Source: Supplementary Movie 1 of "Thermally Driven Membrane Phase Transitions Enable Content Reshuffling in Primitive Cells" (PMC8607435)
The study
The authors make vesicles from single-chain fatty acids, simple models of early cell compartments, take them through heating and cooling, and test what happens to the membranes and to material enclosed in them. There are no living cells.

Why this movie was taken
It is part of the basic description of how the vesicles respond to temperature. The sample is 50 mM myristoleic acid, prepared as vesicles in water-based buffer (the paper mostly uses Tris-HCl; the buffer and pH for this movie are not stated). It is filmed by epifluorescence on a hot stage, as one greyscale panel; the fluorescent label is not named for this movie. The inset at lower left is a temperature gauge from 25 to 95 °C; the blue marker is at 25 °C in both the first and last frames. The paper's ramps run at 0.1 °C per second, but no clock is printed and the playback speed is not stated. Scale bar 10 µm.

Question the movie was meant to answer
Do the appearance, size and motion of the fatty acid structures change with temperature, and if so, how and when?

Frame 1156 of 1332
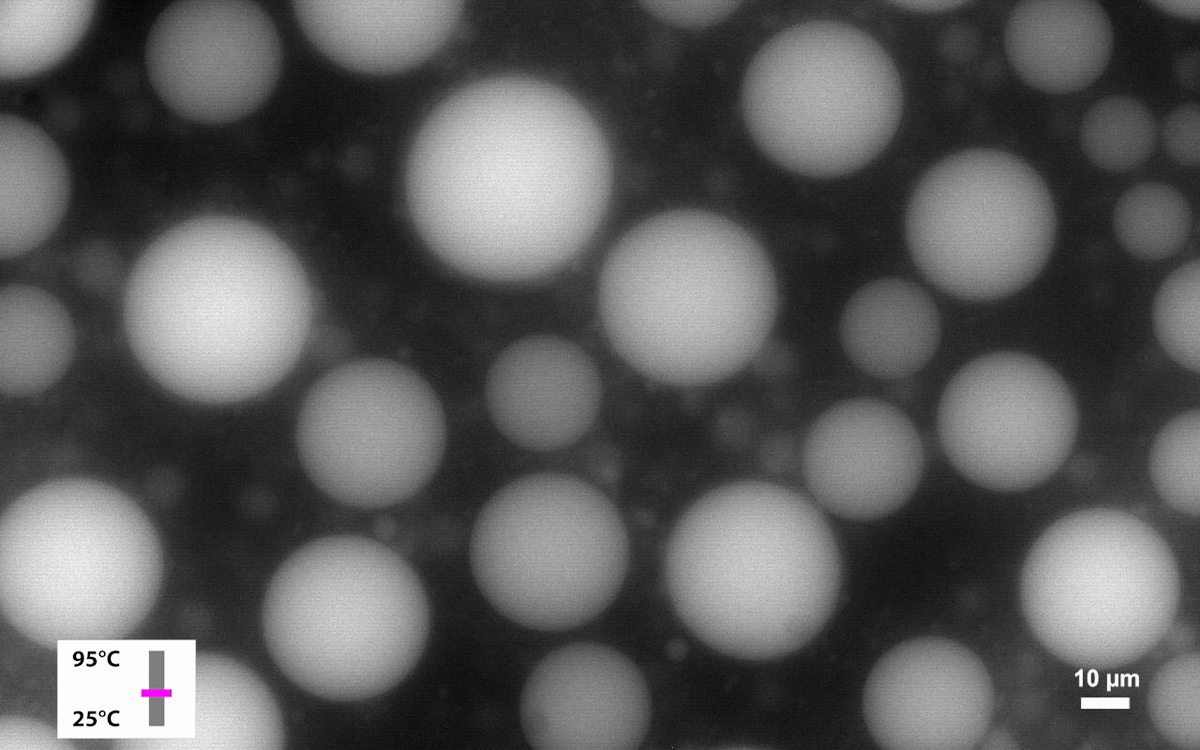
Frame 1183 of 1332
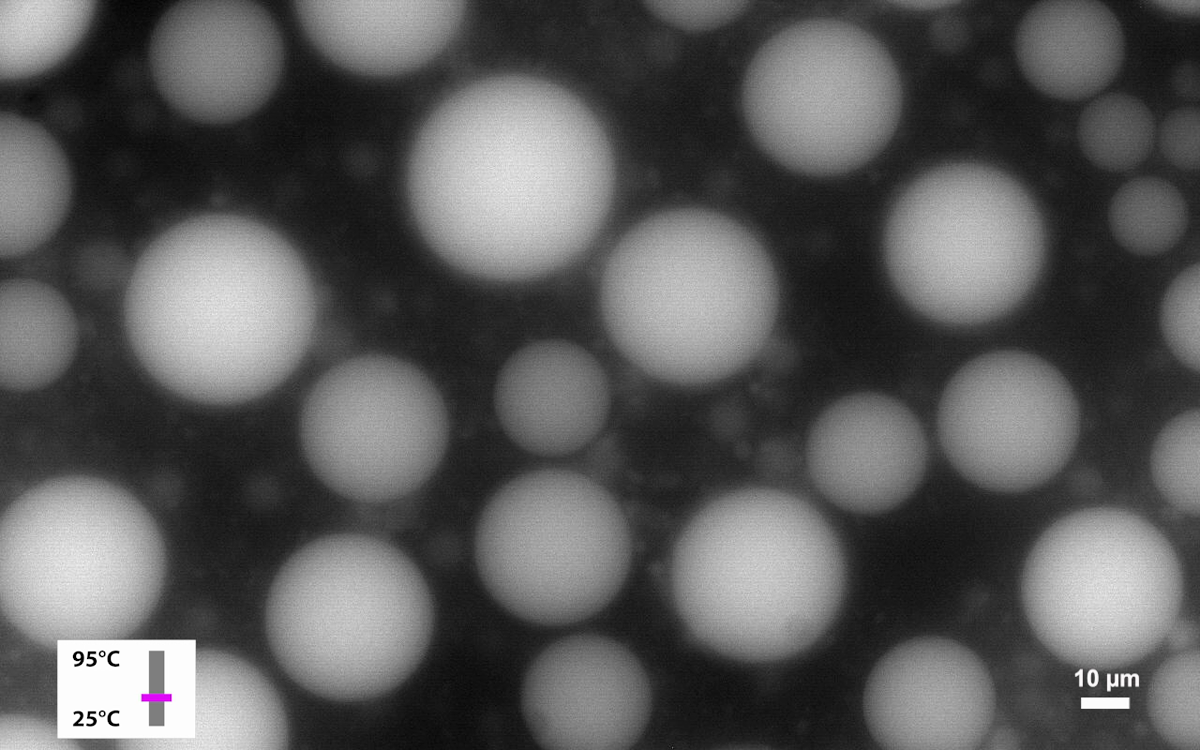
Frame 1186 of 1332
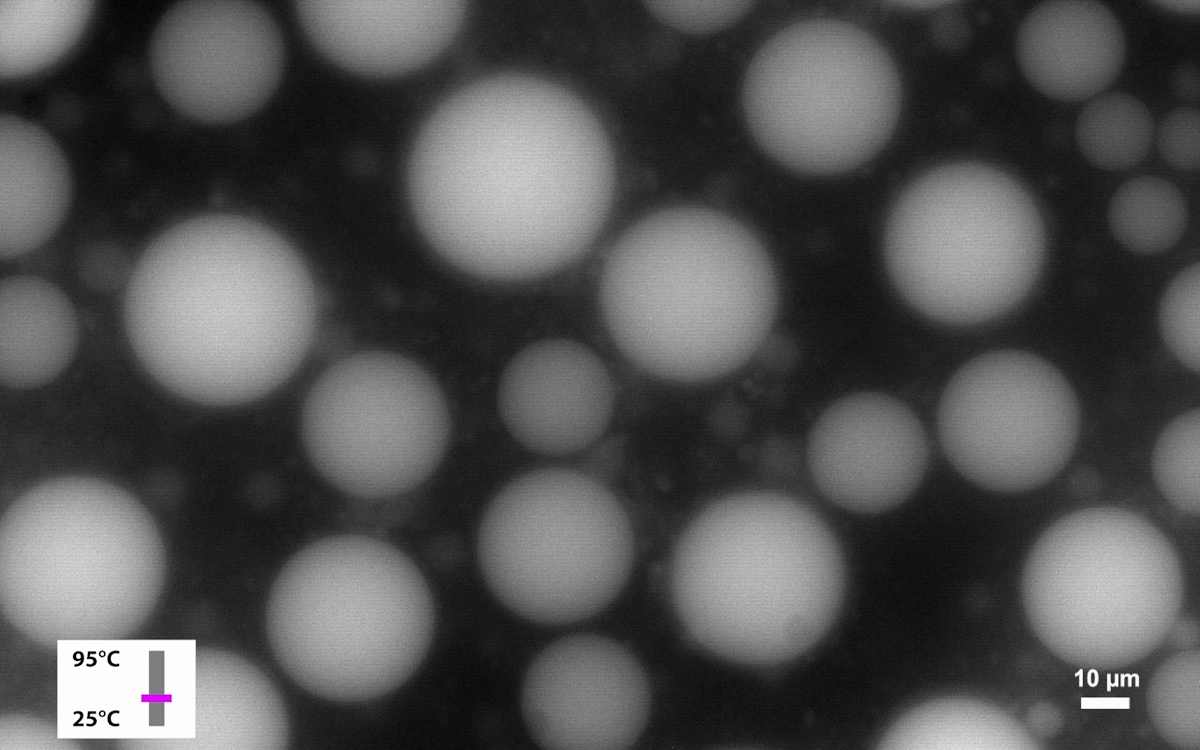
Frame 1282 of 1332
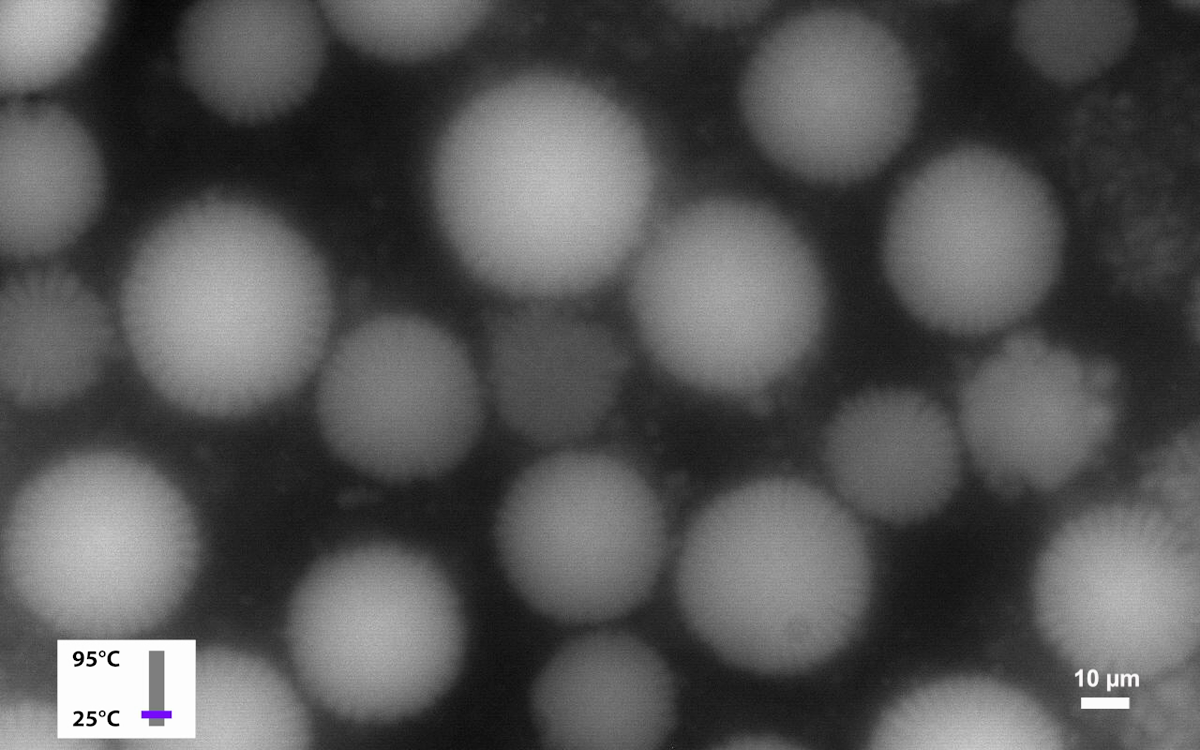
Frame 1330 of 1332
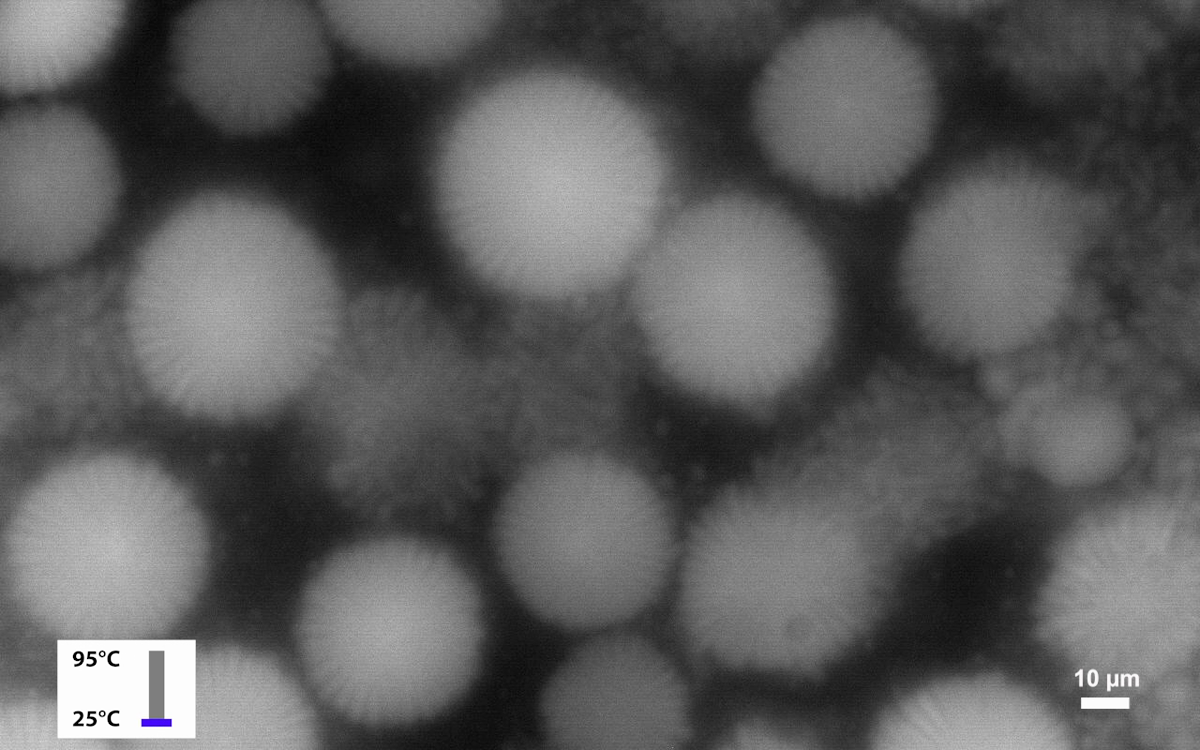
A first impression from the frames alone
Droplets parked for minutes start moving again, in different directions, as hydration begins. Seen: from about frame 988 to 1183, unmerged droplets keep nearly the same places (about 1 µm or less in the sheets). Between 1186 and 1216, near 50 to 45 °C, many shift by roughly 1–6 µm. One lower-left droplet moves mainly downward, its left neighbour mainly sideways, and the droplet above moves slightly upward, so pure stage drift does not fit. Motion continues to 1254. It starts about when the smallest right-hand droplets dim and before obvious ridges. Established: uneven surfactant coverage or dissolution can drive interfacial (Marangoni) flow and droplet motion. Inference: lipid leaving or recharging at the surfaces may mobilize the droplets, making motion an early readout of the oil-to-membrane return. Detachment from glass, convection, swelling of crowded neighbours, or recoil from the merger near frame 1184 are alternatives.

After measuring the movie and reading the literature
Cooling sets stuck fatty-acid oil droplets loose
As hot fatty-acid oil droplets cool, they stop sitting still and wander in different directions before buds become visible on them, and the same loosening happens at a higher temperature in a second, more dilute sample.

What is missing comes first: nothing here shows contact angle, pH or water flow, so why the droplets start to move is inferred. That they start to move is measured.

When this fatty acid is hot it is oil; cooling should return it to membrane. I tracked 19 droplets. In equal 30-frame windows, 0 or 1 of 19 moved more than 1 µm up to frame 1150, 5 did in 1150-1180, and 17 in 1186-1216, near 50-45 °C. Neighbours went different ways, and removing shift, rotation, stretch and shear left 2.55 µm. The merger near 1184 is not the cause: 7 of 19 had already moved, and distance from it did not matter.

Movie S2, five times more dilute, repeats the release near 72-70 °C. There 278 of 452 droplets moved more than 0.5 µm in 12 frames, against 22-30 of about 500 in equal earlier windows, and this was before the picture blurred. The different temperature shows this is not one fixed threshold.

The parked phase is informative. Free droplets of this size should jitter by about 0.7 µm per step; these moved 0.09. Specks in the gaps were not parked. The droplets were therefore probably held, most simply by the glass, and cooling let go of them.

For about a minute after release the motion is persistent in 18 of 19 droplets (exponent 1.61, velocity correlation 0.55), then fades towards near-random wandering. Brownian motion alone does not give that burst. Marangoni flow, uneven release or local convection could. No neighbour repulsion was seen, with a wide error. The reader's mechanism remains possible for the burst but is not shown; detachment, which the reader listed as an alternative, better explains the onset.

Several results went against me. The shrinking outlines I first took for lifting depend on droplet size as a focus change would (rho 0.91). Smaller-first order is only a trend once each droplet's noise is considered (p=0.054), and displacement in S2 shows almost no such order.

The source shows visible budding at about 45 °C, roughly 5 °C after motion starts, and reports a Tris pH shift with temperature. The passages and figures read mention no release or motion on cooling. The nearest paper opened, PMC12354923, has olive oil leaving glass as pH rises. What is left as new is release on cooling in a protocell system, with a brief burst of motion. Tracers, a pH-stable buffer and coated glass would decide the cause.

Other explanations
1. Marangoni propulsion as sole cause, about 15-20 %. For: persistence in 18 of 19 droplets; larger faster in 1186-1222 (rho 0.53, p=0.02), though not significant in 1204-1222 alone (p=0.11). Against: droplets were nearly immobile first; no neighbour repulsion or attraction (-0.12 ± 0.8 µm, 18 pairs; wide error). It may drive the burst.
2. Brownian motion alone once freed: burst steps are no larger than the expected 0.7 µm, so size proves nothing. Rejected for 1186-1222 by persistence; adequate for most motion after about 1255.
3. Stage drift, zoom or rotation: present but small; affine residual 2.55 µm. Rejected.
4. Thermal convection: residual velocity correlation between droplets 0.13-0.21 at all gaps in the burst, about 0.3 after 1225. Field-scale flow unlikely; local cells not excluded.
5. Merger recoil: 7 of 19 moved before; no distance dependence (p>0.12); outward bias -0.62 ± 0.51 µm. Rejected as main cause.
6. Swelling of crowded neighbours: median radius change 0.09 µm in 1186-1216. Rejected for onset.
7. Refocus: likely explains part of the radius and brightness change near 1183-1192, but not independent reversing paths, nor S2 motion before its blur.

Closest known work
PMC12354923 (nearest; opened, passages): olive oil on glass under water; contact angle rises with pH, free fatty acids deprotonate, interfacial tension falls, drops detach by roll-up or necking. Same (if the inference holds): fatty-acid charging frees oil from glass. Left as new: onset on cooling during an oil-to-membrane return, in many micrometre-scale droplets, with a burst of persistent motion before visible budding.
PMC11579963 (opened, passages): surfactant droplets floating at an air-water surface drive Marangoni flows and repel one another while growing myelins. Different: air-water surface, large droplets; no repulsion found here.
PMC7511956 (opened, passages): droplets positioned by Marangoni flow and myelin filaments at an air-water surface; no thermal release.
PMC4977503 (abstract opening only): self-propelled underwater oil droplets of micrometre scale; different chemistry.
PMC8607435 (source, opened): same movie; motion on cooling not discussed in the passages read.

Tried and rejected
Translation, similarity and affine drift. Merger recoil by timing, distance, direction. Neighbour attraction or repulsion. Displacement against radius dip: no link (rho 0.25, p=0.29). Radius dip as evidence of lifting: dropped, it tracks size (rho 0.91). Smaller-first order: downgraded to a trend. Size-dependent loss of place in S2: downgraded as blur-confounded. A dark spot in droplet 3 seems fixed while the droplet moves (by eye), so likely dust, not an internal-flow marker; the automatic dust tracker failed and was discarded.

